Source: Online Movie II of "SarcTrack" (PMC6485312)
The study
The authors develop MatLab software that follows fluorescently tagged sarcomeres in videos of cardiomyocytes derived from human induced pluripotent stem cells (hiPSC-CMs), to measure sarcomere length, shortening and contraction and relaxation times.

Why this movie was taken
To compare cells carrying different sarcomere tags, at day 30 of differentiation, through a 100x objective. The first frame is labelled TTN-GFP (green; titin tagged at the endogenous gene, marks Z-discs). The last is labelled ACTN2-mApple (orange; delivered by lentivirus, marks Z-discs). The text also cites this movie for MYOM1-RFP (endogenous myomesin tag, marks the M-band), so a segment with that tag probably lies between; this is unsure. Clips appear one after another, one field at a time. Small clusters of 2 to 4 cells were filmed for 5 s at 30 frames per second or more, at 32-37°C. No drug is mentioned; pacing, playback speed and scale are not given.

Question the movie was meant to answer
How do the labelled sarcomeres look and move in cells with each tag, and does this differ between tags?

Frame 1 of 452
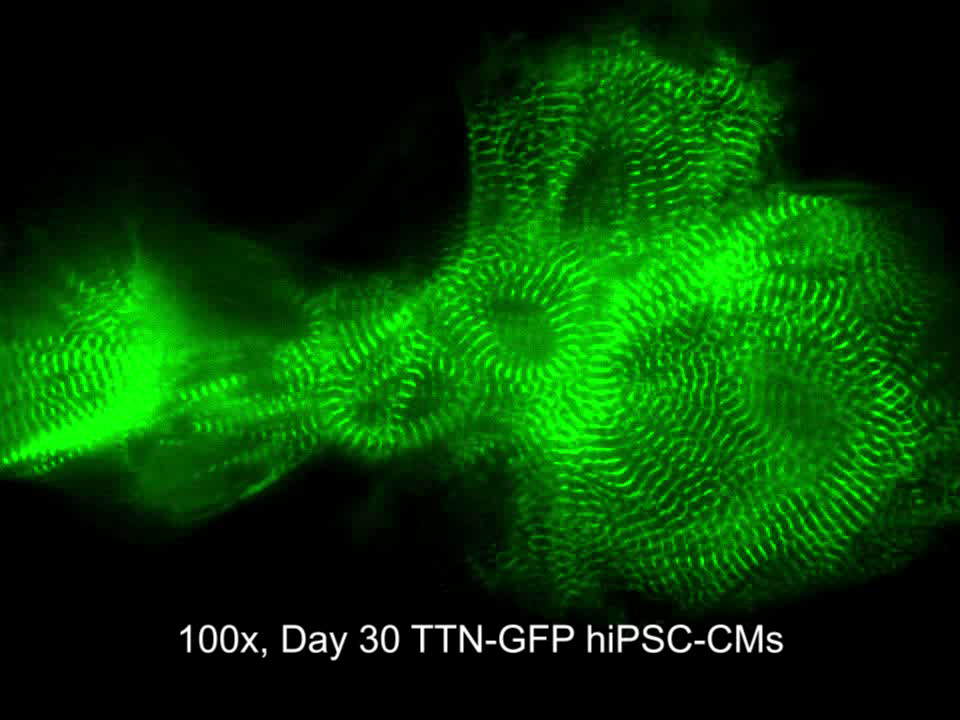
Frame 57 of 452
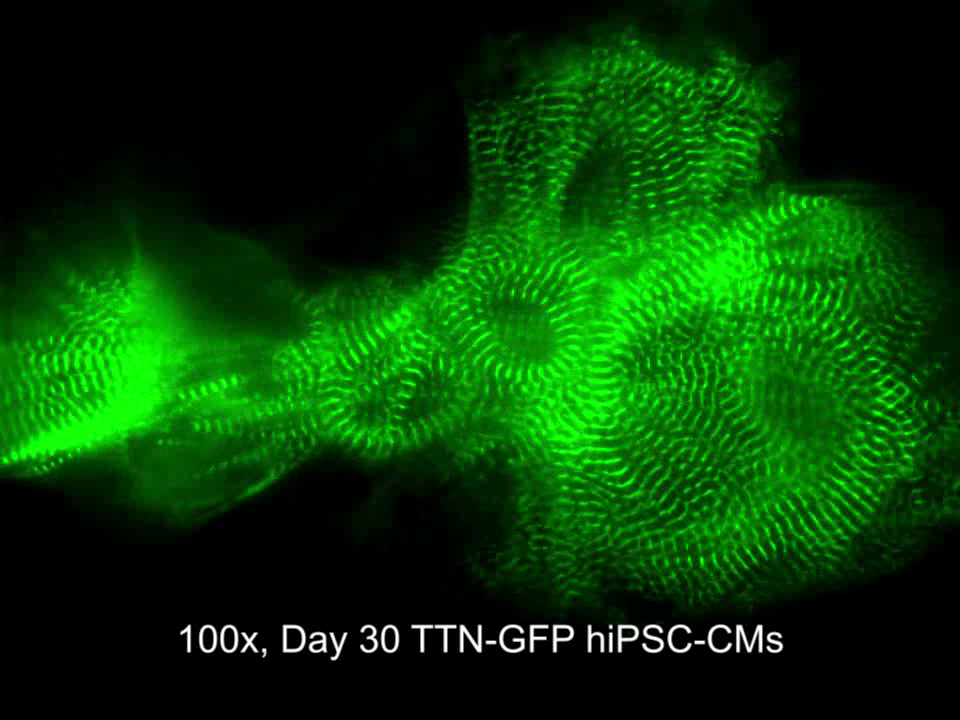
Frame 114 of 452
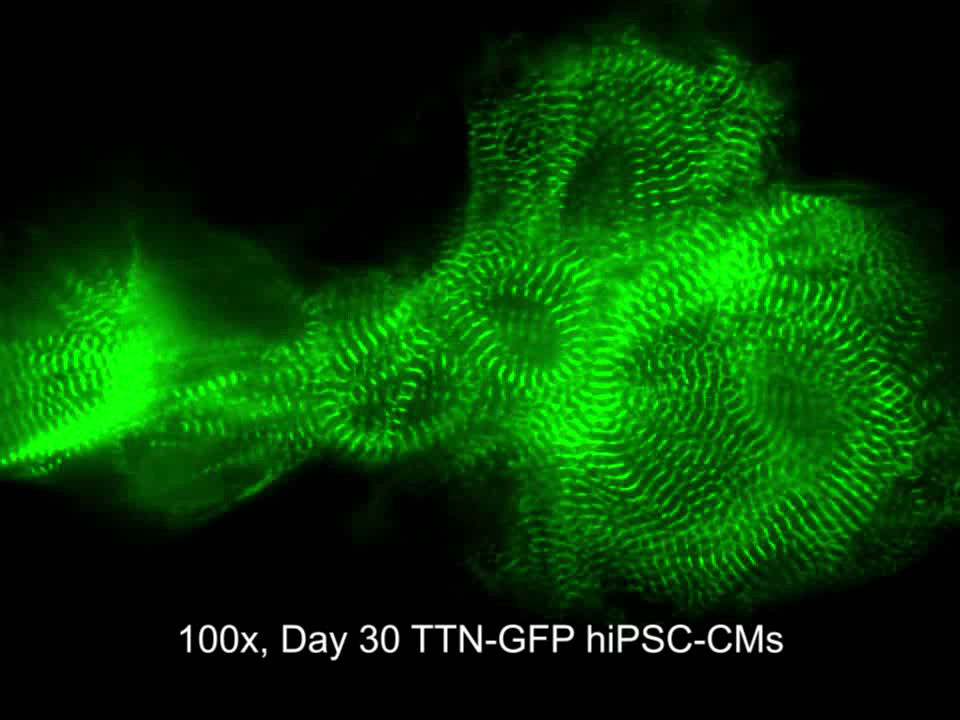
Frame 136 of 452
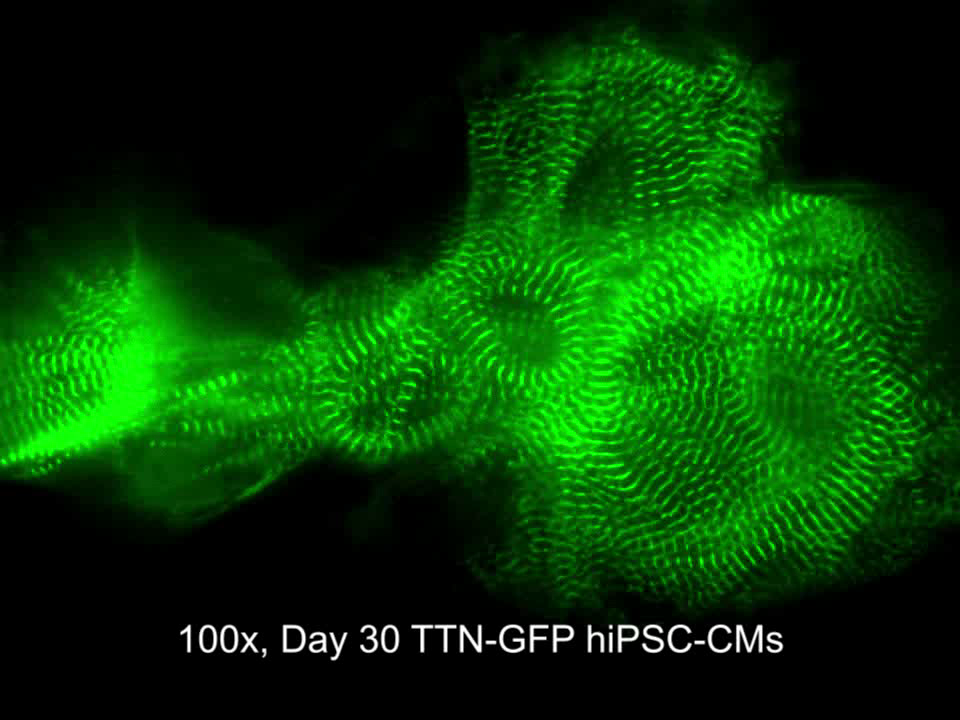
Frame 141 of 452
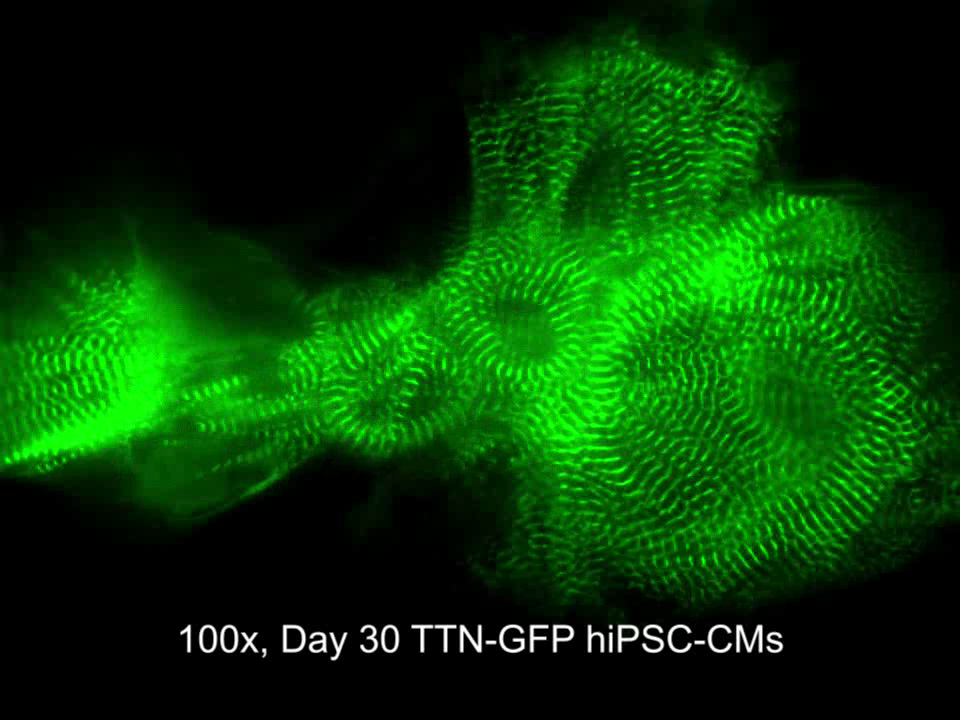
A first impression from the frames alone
Fast-on regions are also fast-off: two kinetic classes of sarcomere tug against each other within one cluster. Seen: the middle region and central ring shorten by about a tenth within a few frames of onset (138-141) while the large cell lags. In the two earlier beats these same regions re-lengthen first (about 26-31 and 85-97) while the large cell still pulls, and the ring is briefly longer than at rest. Its direction of travel also reverses within a beat (141-151). Speed of rise and speed of fall go together in the same places, beat after beat. Inference: this is hard to explain by slow spread of excitation, since onset is nearly simultaneous. It suggests intrinsic differences in calcium transient, myosin isoform or phosphorylation, or in load. A whole-cell average would merge a fast and a slow population and could misreport relaxation time. Late overextension of single sarcomeres is known in other hiPSC-CMs (PMC13574337); the pairing of fast rise with fast fall by region or cell is the less expected part.

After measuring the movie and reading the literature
Regions that contract first also relax first
In one small cluster of beating human heart cells, two small areas contract and relax before a larger neighbour in every beat that could be timed, but the later areas do not relax more slowly in a consistent way, and this movie cannot tell whether the order comes from a delay or from different muscle properties.

The test that would decide the cause, calcium or voltage imaging with one region isolated, cannot be run on a movie; and a toy model that I hoped would separate delay from intrinsic kinetics did not.

Heart cells joined in a cluster pull on each other, so how one region shortens depends on its neighbours. The first reader saw two ring-shaped areas contract fast and relax fast beside a slow large cell, and proposed two kinetic classes.

I measured local Z-disc spacing with a rescaling control. Of 151 frames 40 are repeats, and beats match better without them, so I give no milliseconds.

The order is real in this one cluster. Both rings half-shorten before most of the large cell, though its left core follows within a frame or so, and both half-relax before 5 of 5 large-cell regions in 2 of 2 relaxations. They then overshoot rest by 3.5-5.4%. Across 135 windows early half-shortening goes with early half-relaxation (rho 0.71), and the order repeats between beats (0.94 onset, 0.73 relaxation). The ring moves slightly left, then right while the large cell shortens, as the reader said, with some tracking drift.

The pairing of speeds is not confirmed. Rise and fall durations are weakly inverse (rho -0.38; -0.35 across beats) and normalised peak rates unrelated (0.06). Against my reading, absolute peak rates do pair (0.34), the rings being faster both ways, and the bottom of the large cell is slow both ways. Early-off was mostly read as fast-off. Onset is not simultaneous: 3 of 5 large-cell regions are stretched 1.0-2.2% first.

In two other movies and two other tags, timing is linked in 7 of 7 beats (weakly for MYOM1), while fast rise with fast fall appears in 0 of 7.

My best explanation, about 50%, is a time shift between linked regions; a delay alone reproduces the main signs. An intrinsic difference, about 35%, with both slower rise and longer activation does so too; a strength difference alone does not. So the reader's cause is possible but unproven, and the argument that delay is hard to reconcile fails.

The source paper already states that sarcomeres are asynchronous and that averaging misreports times; its day-30 plots show field means only. Coupled elements with delay are the muscle-duplex field (PMC4821177), and tug-of-war is known in hiPSC-CMs, mainly stochastic (PMC13574337). What is left is a repeating regional order in a small cluster: a modest new case.

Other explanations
(1) Intrinsic kinetic difference (calcium transient, isoform), about 35%, raised after a new test. For: a late element with threefold slower rise plus 1.3-fold longer activation, no delay, also gives early-on/early-off, pre-stretch and leader overshoot. Rings are faster in absolute rate on and off. Against: normalised rates and durations do not pair. Slow rise alone gives almost no shift in half-fall; longer activation alone gives no pre-stretch.
(2) Strength difference alone with common timing, about 10%, including load or attachment, which were not simulated. For: rings shorten about twice as much. Against: in the toy a weaker element has no late onset and no pre-stretch; depth does not track half-rise (rho -0.13) or half-fall (-0.10).
(3) Playback or measurement artefact, about 5%. For: 40 repeated frames, JPEG compression. Against: all regions share each frame, low rest scatter, order repeats.

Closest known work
Nearest: PMC4821177 (opened at passages), review of muscle duplexes: asynchrony of two interacting elements may come from different kinetics or delayed excitation, and sequence and delay shape each element's mechanics. Same: the principle. Differs: muscle preparations and models, not a hiPSC-CM cluster.
PMC13574337 (opened at passages): hiPSC-CM sarcomeres in a tug-of-war with overextension late in contraction. Same: antagonism and overextension. Differs: single sarcomeres along a myofibril, largely stochastic between beats; here regions repeat (serial r 0.77 against mutual 0.22, 175 windows, two relaxations; different scale and measure).
PMC6485312 (source, opened): asynchrony stated, not mapped.
PMC6294072 (listing only): faster atrial-type tissue, a lead only.
Left as new: a repeating regional order in a small cluster, with rise and fall durations not positively paired.

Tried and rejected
Display-frame timing. Pairing of rise and fall speed by duration and normalised rate. Depth as hidden cause. Rings removed: timing link weaker, still present. My earlier claim that slower kinetics gives no pre-stretch: withdrawn, since slow rise with longer activation does give it. Bridge (rest scatter 0.51%) and left bright cell (0.35%, partly saturated by eye) not used for the conclusion. First ring tracking failed on software; repeated. Paced, drug and mutant clips not measured.

